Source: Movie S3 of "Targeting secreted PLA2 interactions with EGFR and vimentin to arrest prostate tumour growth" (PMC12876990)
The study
The authors work on hGIIA, a secreted phospholipase A2 that is overexpressed in prostate cancer. They add fluorescently tagged hGIIA to cultured human prostate cancer cells, follow it inside living cells, and test peptides designed from its structure.

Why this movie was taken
It is part of the live imaging of hGIIA together with vimentin, an intermediate filament protein. It is a close-up of Movie S2, whose legend gives LNCaP cells transfected with vimentin-EGFP (green) and incubated with hGIIA labelled with Alexa Fluor 568 (red, 200 ng/mL) for 24 hours; the methods describe this transfection only for PC-3 cells. No peptide treatment is mentioned. Green shows vimentin; the paper calls the red spots hGIIA-positive vesicles. Single merged panel, confocal, 500 frames. No clock or scale bar is seen in the first and last frames, and the frame interval is not stated for this movie.

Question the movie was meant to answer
How do the hGIIA-positive vesicles behave over time, and does their behaviour have any relation to vimentin?

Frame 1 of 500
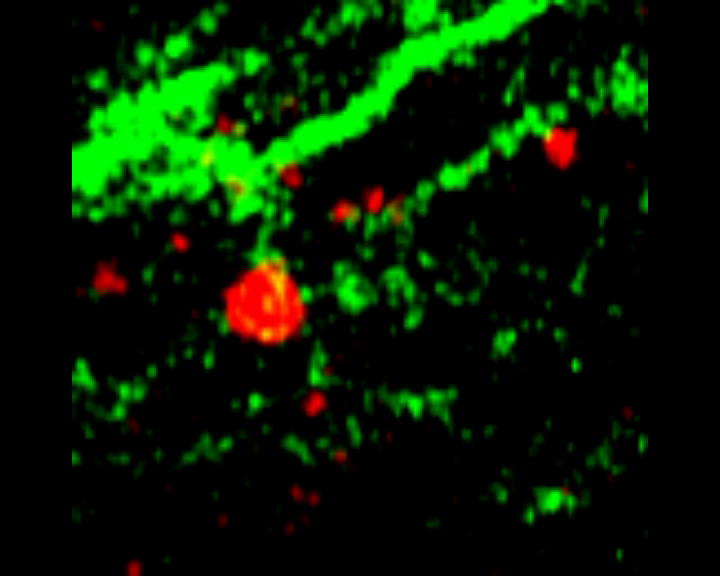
The system is the cytoplasm of a prostate cancer cell that has taken up hGIIA from its medium, with the enzyme now held in vesicles among vimentin filaments. Cells probably internalise such a secreted protein by endocytosis, and microtubule motors normally carry the resulting endosomes, which fuse and mature toward lysosomes. Vimentin is not a motor track, but in other cells it anchors endolysosomes near the nucleus (PMC10505911), and vimentin itself is moved along microtubules by kinesin and dynein (PMC12989643). The movie asks whether vimentin restrains or guides hGIIA vesicles, or merely lies nearby.

After about 24 hours of exposure, the cell holds hGIIA in compartments of very different sizes, from faint puncta to one body about 1.5 µm across, perhaps a late endosome or lysosome formed by fusion, though a cluster or aggregate is possible. Vimentin forms a thick bundle, loosely packed here, which leads toward a long cell process in the wider view of the same cell. It meets a slimmer curved arm at a dense junction; a thinner beaded strand runs roughly parallel to the arm, and many short pieces lie scattered, some possibly filaments crossing the focal plane. A vimentin strand runs from the junction to the large body, where the signals overlap, and several smaller vesicles sit against the junction or beaded strand. Others lie apart from any visible vimentin, so contact is not universal. Overlap at this resolution shows proximity, not binding: vesicle membrane would normally separate luminal hGIIA from cytosolic vimentin.

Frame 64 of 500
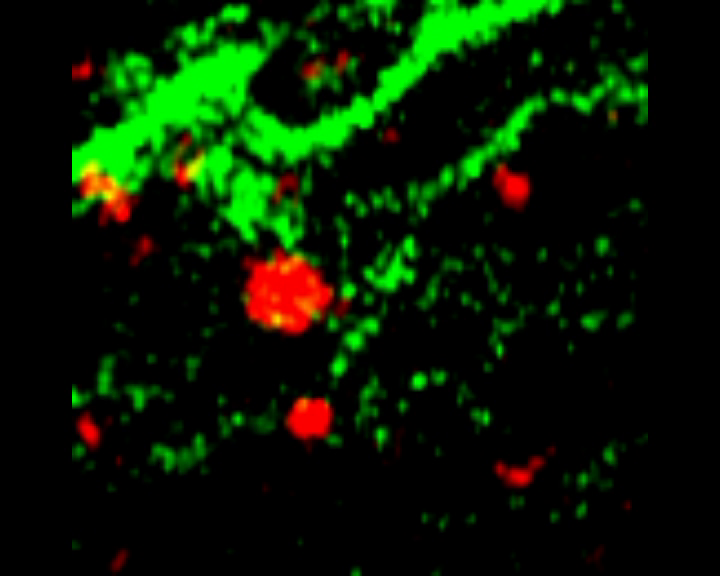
The cell moves some hGIIA vesicles in bouts while its largest hGIIA body only creeps, by about a third of its own diameter. A mid-sized vesicle enters quickly through the lower cytoplasm, slows, makes a second run and then stalls near the large body without merging. Such stop-and-go travel in one overall direction suggests motor transport, probably on unlabelled microtubules. Vimentin pieces touch it on changing sides, but these pieces flicker from one frame to the next, so they reveal neither a track nor a lasting attachment.

The beaded vimentin strand makes closer contact. One vesicle hovers between this strand and the curved arm, then moves onto the strand and runs along it, overlapping vimentin, toward its far part; microtubules parallel to the strand could carry it. A second vesicle lingers beside that far part, stretches, then shifts back roughly parallel to the strand toward the junction. The stretching could mean pulling by motors, release from a tether, or two unresolved vesicles.

A small hGIIA punctum lingers on the vimentin link between junction and large body, and hGIIA briefly bridges the gap to the body, an early hint of docking or exchange. Vimentin itself is flexible: the curved arm bows where it meets the junction.

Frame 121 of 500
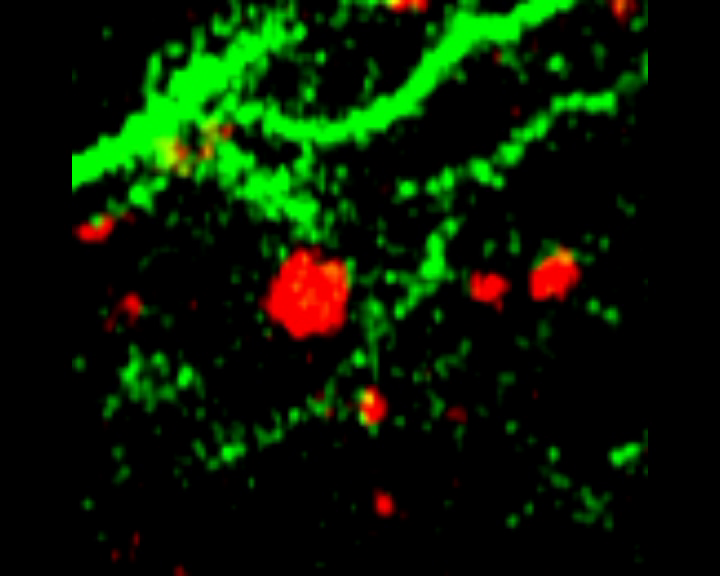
The cell restarts its mid-sized hGIIA vesicle, which had stalled near the large body. The vesicle moves on quickly, nearly pauses, then turns and accelerates away from the large body toward the beaded vimentin strand. Such pausing, turning and resuming fits motors engaging and switching microtubules, though none are labelled.

The vesicle that lingered beside the beaded strand leaves it and crosses open cytoplasm, so any tether there was reversible. It meets the mid-sized vesicle, and the two look like one two-lobed body for a few frames before a smaller vesicle emerges on the opposite side and retreats. Their sizes suggest that they passed or briefly docked, without lasting fusion. Another vesicle makes a fast run through the vimentin-poor lower cytoplasm.

The large body again only creeps, still next to the vimentin junction, while the short vimentin pieces around it flicker too much to count as contacts. The thick bundle persists. Smaller hGIIA vesicles keep reappearing along its inner flank, suggesting local retention or crowding, whereas the longest runs of this interval cross vimentin-poor cytoplasm.

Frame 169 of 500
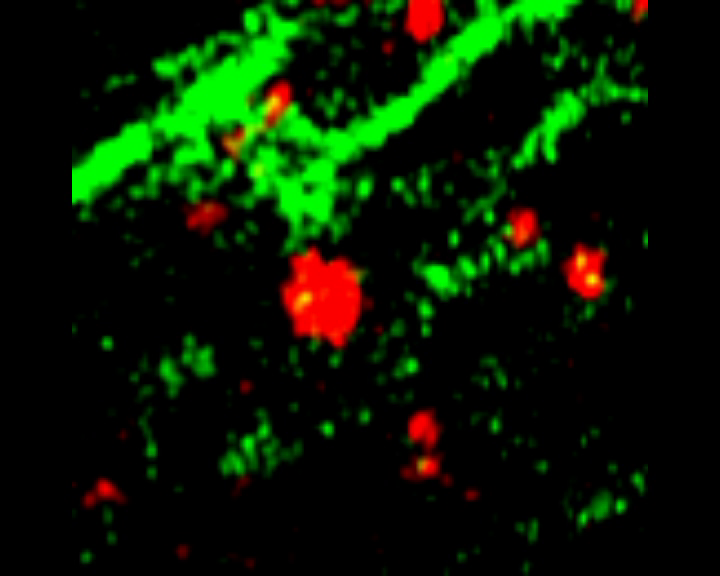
The cell is reshuffling hGIIA vesicles within the vimentin-rich junction, so this region can slow cargo without trapping it for good. One vesicle appears on the outer flank of the thick bundle, shifts along it away from the junction, lingers with strong vimentin overlap, then runs on beside the bundle and out of view. On the opposite side, a lingering vesicle gives way to a chain spanning the gap between bundle and dense junction mass. This could be a stretched tubule or several vesicles in line. It soon breaks up, leaving an elongated vesicle and a smaller one against the bundle and a dim one outside. That fits retention followed by motor pulling, although crowding or focal shifts could contribute.

The smaller vesicle that retreated from the pair beyond the beaded strand creeps, then jumps toward the strand, while its mid-sized former partner hardly moves although little vimentin touches it. Two lower vesicles converge but remain distinguishable, so docking or chance meeting is possible. The large body still only creeps while its visible vimentin contacts change, which fits a loose, renewable tether or simple size-related drag.

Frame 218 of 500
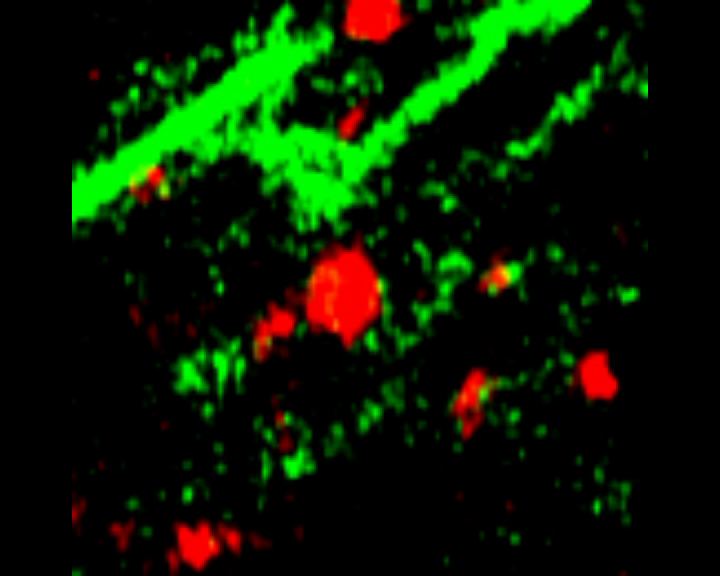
The cell now moves two hGIIA vesicles in the same direction along opposite flanks of the thick vimentin bundle. On the outer flank, one appears near the bundle's end and makes a steady run alongside it before it is lost from view. On the inner flank, a vesicle left by the broken chain creeps the same way, dimming and recovering. The chain's elongated vesicle goes elsewhere: it slips between bundle and curved arm to the outer side. In migrating epithelial cells vimentin can template microtubules, yet in fibroblasts microtubule alignment survives loss of vimentin (PMC11697242). The bundle may therefore guide cargo indirectly, or cell shape may align both; microtubules are unlabelled here.

Vimentin contact does not dictate stopping. The mid-sized vesicle beyond the beaded strand advances, pauses with little vimentin visible, then resumes, while the smaller one travels beside the strand, lingers in overlap at its far end and leaves. The two lower vesicles separate and later meet again, arguing against lasting fusion. The large body only creeps next to the vimentin junction; an elongated vesicle now lies beside it, without evident merging.

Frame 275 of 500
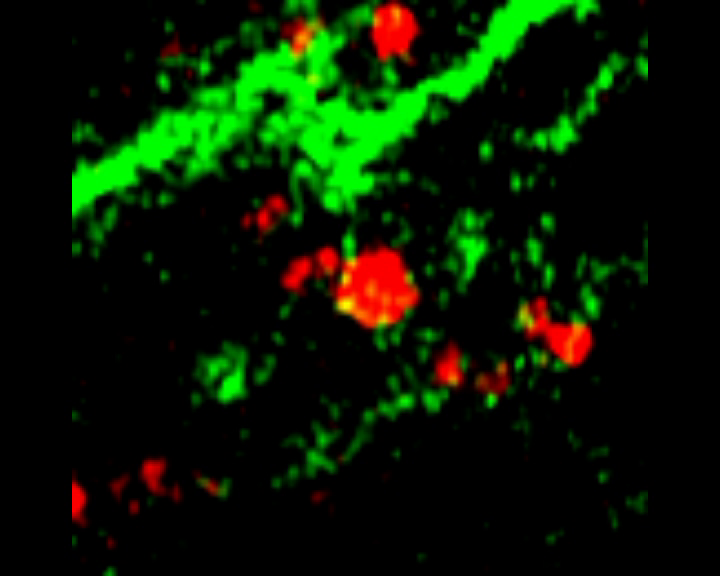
The largest hGIIA body becomes a docking site. The elongated vesicle beside it seems to attach to its flank, and the attached signal works round the body's surface until it faces the vimentin junction, where it stands as a necked projection. This separates and rejoins, becomes a forked chain, shortens to a stub and swings round to the flank, where small vesicles collect. Vesicles docking and rolling over the surface would fit, as would a motor-drawn tubule; budding and fusion are not resolved. The body itself only creeps.

Meanwhile a vesicle from the gap between bundle and arm passes through the vimentin junction within a few frames, overlapping strongly midway, and emerges on the large body's side. The mesh is no barrier there, unless the vesicle slips above or below it.

A large vesicle settles against the thick bundle's end. A smaller one beside it overlaps vimentin strongly, then appears to run along the bundle to its outer flank, and another later takes its place, strengthening the case for a shared route, probably parallel microtubules. The bundle's end loosens into a mesh and joins the dense junction more broadly. Beyond the beaded strand, the lower pair lingers without lasting fusion as a mid-sized vesicle, probably the one that earlier left view, approaches.

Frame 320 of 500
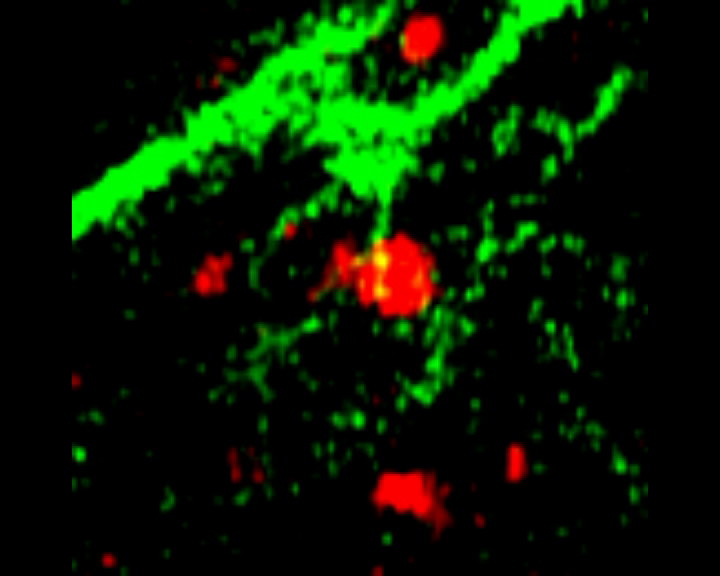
The cell drives its mid-sized hGIIA vesicle past the remaining lower vesicle rather than delivering it there. Its smaller companion first moves the other way, while the mid-sized vesicle runs quickly through cytoplasm with only scattered vimentin, brushes the lower vesicle and hovers beyond it. Later the companion and lower vesicle draw together and move outward as a pair, and one appears to reach the mid-sized vesicle, giving it a tail. A close neighbour therefore explains the tail better than stretching. Another vesicle appears to run along the thick bundle's outer flank and disappears, supporting the shared route there.

The large body creeps only about a third of its diameter while its vimentin link thins, breaks from view and returns, ending as a straight strand from the junction with strong overlap. This looks like a renewable tether, but focal shifts or weak signal could mimic reattachment. Its neighbouring hGIIA vesicle repeatedly joins and separates from it, so transient docking looks likelier than steady budding.

An elongated vesicle lingers against the vimentin mass, then moves away abruptly. A small punctum remains on a newly visible vimentin thread; fission or a separate vesicle could explain it.

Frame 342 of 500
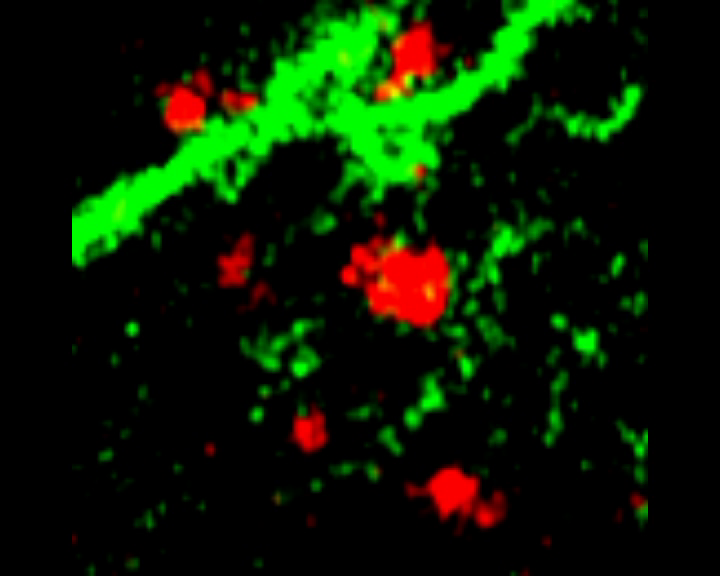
The cell now appears to run hGIIA vesicles both ways along the thick vimentin bundle's outer flank. A bright vesicle appears at the far part of the bundle, advances quickly toward the vimentin junction, then slows. A smaller, strongly overlapping one seems to come the opposite way from the bundle's end, so the two finish near each other. Opposing motors on bundle-aligned microtubules would explain this, although identities across the fast steps are uncertain.

The large body's straight vimentin strand fades, returns briefly and goes again, yet the body still only creeps, so that strand alone is not what holds it; size-related drag or unseen contacts remain possible. Small hGIIA puncta appear between the body and the vimentin mass, and one ends on the mass, fitting local exchange without showing budding.

The mid-sized vesicle and its tail repeatedly part and touch, further supporting a docked neighbour rather than a stretched vesicle. Another lower vesicle moves toward the large body, then hovers near scattered vimentin pieces.

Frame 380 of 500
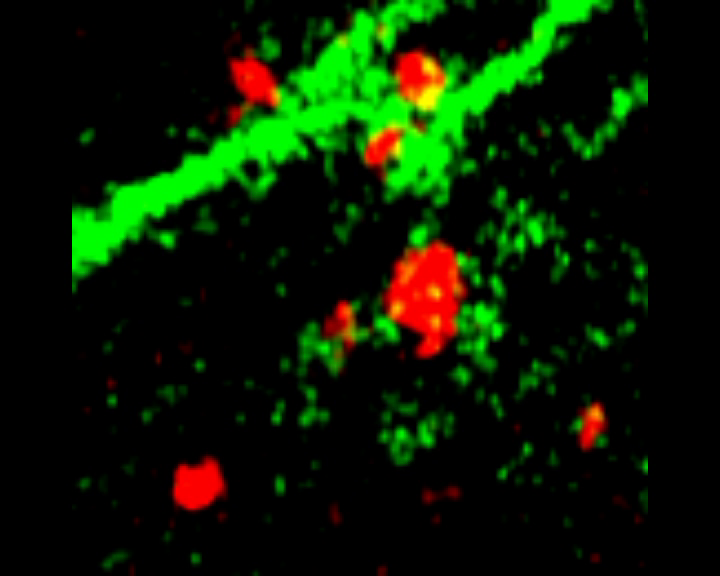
The cell now trades small hGIIA cargo between its largest body and a nearby cluster of vimentin pieces. Lobes on the body's side resolve into a distinct vesicle, which moves off as the body rounds up, and hGIIA puncta spread along the vimentin cluster. One vesicle then appears to return from the cluster, slides beneath the body and joins it as a new lobe, while a dim, overlapping structure stays behind. Docking and undocking would explain both steps, although fission and fusion are not excluded.

A small vesicle beside the large one at the bundle's end crosses the vimentin junction, overlapping strongly on the way, and emerges on its inner side. A dim vesicle, either this one or a neighbour, then creeps back toward the junction and ends lodged between bundle and dense mass with vimentin overlap. The vesicle at the bundle's end barely moves while its overlap grows and the bundle loosens into a mesh, then condenses. Such a remodelling scaffold may hold cargo locally, or simply crowd it.

The lower mid-sized vesicle hovers, appears two-lobed, then leaves quickly toward the region beyond the beaded strand, where vesicle identities become uncertain. Another bright vesicle enters vimentin-poor cytoplasm quickly, then hardly moves, so hGIIA vesicles can stay put without visible vimentin; motor disengagement or unlabelled tethers could explain this.

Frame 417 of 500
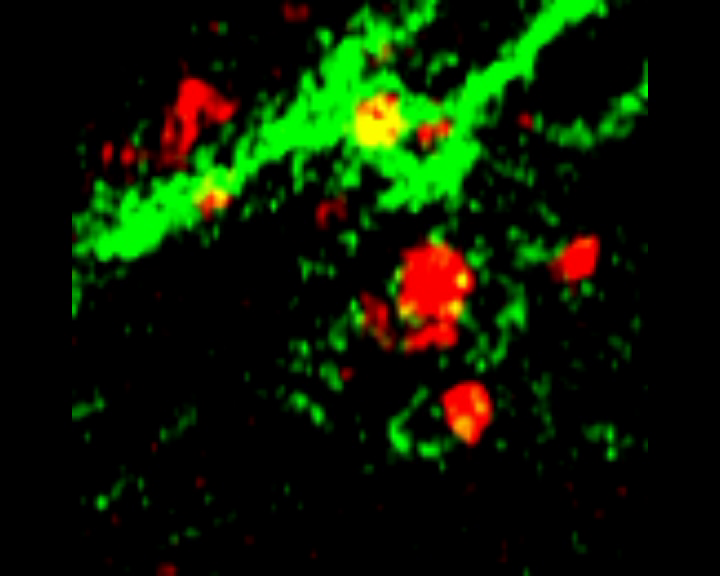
The cell draws its long-settled hGIIA vesicle from the thick bundle's end into the vimentin junction. The smaller vesicle lodged below approaches it first and the two blur together. The larger then shifts inward until vimentin overlaps nearly all of it, while small hGIIA fragments remain beside the dense mass. The junction also opens and reshapes, so scaffold movement, motor pulling or both could carry the cargo; overlap alone cannot show enclosure or fusion.

Traffic along the bundle again goes both ways. A strongly overlapping vesicle advances stepwise from its far part toward the junction, while one on the outer flank lingers at the mesh, then moves off the opposite way, stretching into an irregular shape. This strengthens the case for bundle-aligned microtubules.

The bright vesicle in vimentin-poor cytoplasm was only paused: it travels, stalls, then jumps to a vimentin arc below the large body, as intermittently engaged motors would produce. The large body still only creeps.

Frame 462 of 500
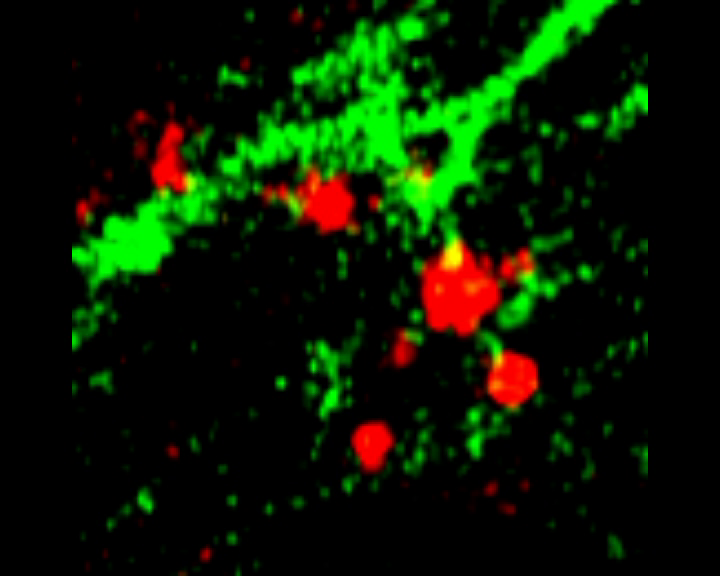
The cell frees its large hGIIA vesicle from the vimentin junction. The vesicle, almost wholly overlapped at first, emerges through the inner side, briefly regains overlap, then ends beneath the bundle, shifted back toward its far part, as the bundle loosens into a mesh. Release shows the overlap was reversible; motor pulling, scaffold opening or both could explain it.

The outer-flank vesicle runs away from the junction, hovers against the bundle, then appears to turn back, consistent with opposing motors.

Below the large body, two vesicles converge, one gliding beside a vimentin thread, then separate. They may have passed each other, since the smaller then appears lower; one continues outward while the other approaches the body. Again, meeting does not become lasting fusion.

The large body only creeps but sheds cargo: the lobe beneath it is drawn into a tail, parts from it within about three frames and glides to nearby vimentin pieces, where it lingers in partial overlap. A vesicle had joined the body at that place earlier, so its departure is a good explanation, though tubule fission would look alike. A spur on another side later gives way to small puncta beside vimentin. The body's vimentin link returns strongly, but the body had stayed put while that link was weak.

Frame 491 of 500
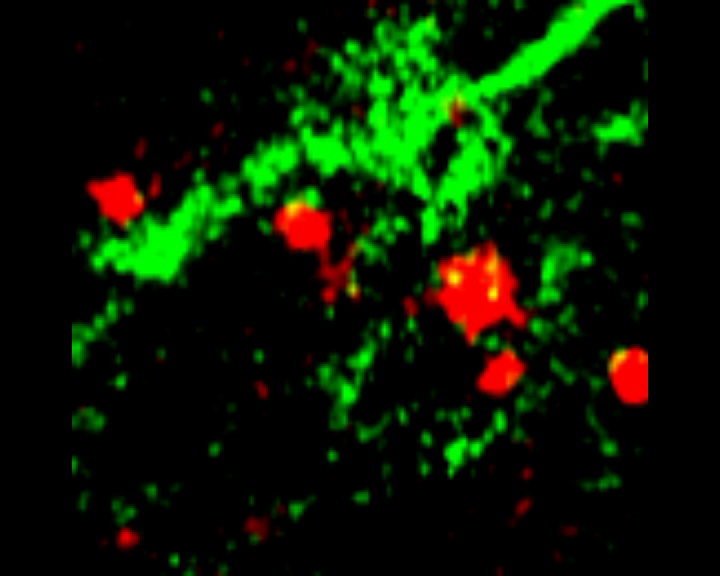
The cell swaps hGIIA cargo around its largest body. The vesicle beside that body first creeps, then travels outward through vimentin-poor cytoplasm to the edge of view. The smaller lower vesicle hovers by a vimentin arc, then appears to jump into the place just vacated. Intermittent motor engagement fits both, and again neither visibly fuses.

The body itself only creeps, although its vimentin link disappears, returns as a thin strand and goes again, further weakening the idea that this link alone holds it. Lobes and puncta still come and go on its sides, partly beside vimentin.

A small hGIIA cluster leaves the vimentin junction for the vesicle under the bundle. They look joined, separate, then joined again by a dim tail, so repeated docking or a thin tubule is possible. The outer-flank vesicle lingers, stretched and dimming, then moves away from the junction. Vimentin contact thus seems to accompany local pauses and exchange without dictating them.

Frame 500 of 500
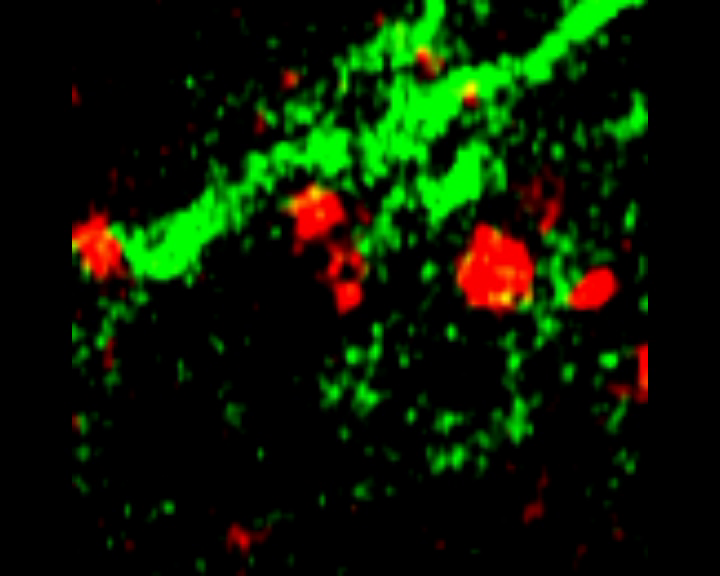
The cell steers a smaller hGIIA vesicle around its largest body without visibly merging the two. The vesicle moves up the body's flank, briefly overlaps vimentin strongly, becomes linked by a short hGIIA bridge, then separates and creeps outward as vimentin pieces occupy the gap. Docking or a transient tubule could explain the bridge, while motors probably drive the travel. hGIIA puncta later appear on another side of the body, which itself only drifts as its vimentin contact comes and goes.

The outer-flank vesicle reaches the thick bundle's far end, partly overlapping it. In the wider view of the same cell only a thinner vimentin strand continues from there, so rounding this end says little about whether the bundle blocks cargo; the earlier crossings of the junction are better evidence that dense vimentin can be passed. Beneath the bundle, the small cluster separates from its vesicle and regathers as a chain, while a punctum stays within the vimentin mass.

Overall, this movie supports intermittent hGIIA transport with local, reversible vimentin contacts. Vimentin may position cargo or organise its routes, but the movie cannot establish binding or show that vimentin causes the pauses.

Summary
The cell keeps internalised hGIIA in vesicles that alternate between pauses and fast runs, probably powered by motors on unlabelled microtubules, within a vimentin network that is itself remodelling. No clock is available, so times are frame numbers. Early on (frames 1–169), a mid-sized vesicle ran, stalled and turned, one vesicle ran along the beaded strand (39–43), and others lingered at the vimentin junction and left. Vesicles moved along the thick bundle's flanks (157–320), then apparently both ways (320–462), and two crossed the junction (218–224, 342–348). A large vesicle entered the junction, became almost fully overlapped by vimentin (417) and came out again (462). The thick bundle was more compact in mid-movie, then thinned and loosened, mainly after about 430.

The largest hGIIA body, about 1.5 µm across, crept throughout, about three of its own diameters in total. Small vesicles joined it, moved round its surface and left, from a brief bridge at 27–29 and often after 218.

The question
The movie answers partly. It shows clearly that hGIIA vesicles move intermittently, reverse, meet and separate (64–169, 380–500). Their relation to vimentin is spatial and reversible: vesicles linger in overlap, travel beside the bundle or strand, cross the junction and leave (39–43, 157–348, 417–462). Contact is neither necessary nor sufficient for stopping: vesicles pause in vimentin-poor cytoplasm (144–165, 363–385) and move while overlapping vimentin (39–43, 218–224, 391–417). Across 737 short track segments, speed did not vary with local vimentin signal (rank correlation 0.02), though identity errors in crowded regions could hide a difference. The authors' legend for a PC-3 cell (Movie S1) reports slower vimentin-positive spots. This movie therefore cannot show that vimentin binds, guides or restrains hGIIA vesicles. It has one field, one focal plane, no microtubule marker and no vimentin perturbation. Small overlap foci inside vesicles are weak evidence: in the largest body they do not persist between frames, and an hGIIA cluster outside the vimentin network in the parent movie has one too, so noise, crosstalk or autofluorescence may produce them.

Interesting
First, the largest body and vimentin junction shift together, although their visible link comes and goes. In the parent movie the body moves about 4.5 µm, whereas hGIIA objects outside this vimentin network move only about 1–2 µm in the same general direction. Stage drift thus explains part of the shift, but not most of it; shared embedding in the cytoskeleton or cell movement must add the rest. Confidence in co-movement is high; in direct coupling, low. Test: fixed fiducials, volumetric imaging and vimentin knockout.

Second, the body seems to dock vesicles rather than steadily fuse or bud. An attached vesicle apparently works round it to the junction side and back (219–256); another joins beneath it (376–378), and a lobe at that place pulls away at 426–429. Kiss-and-run exchange or tubule fission remain possible. Confidence is moderate for docking, low for content transfer. Test: photoactivatable hGIIA cargo with Rab7 and LAMP1 markers, at super-resolution.

Third, vesicles cross the dense vimentin junction within about seven frames (218–224, 342–348), while others linger there for tens of frames. The mesh may open, or vesicles may pass above or below it. Confidence in crossing in projection is moderate; through the mesh, low. Test: fast three-dimensional imaging with microtubules labelled.

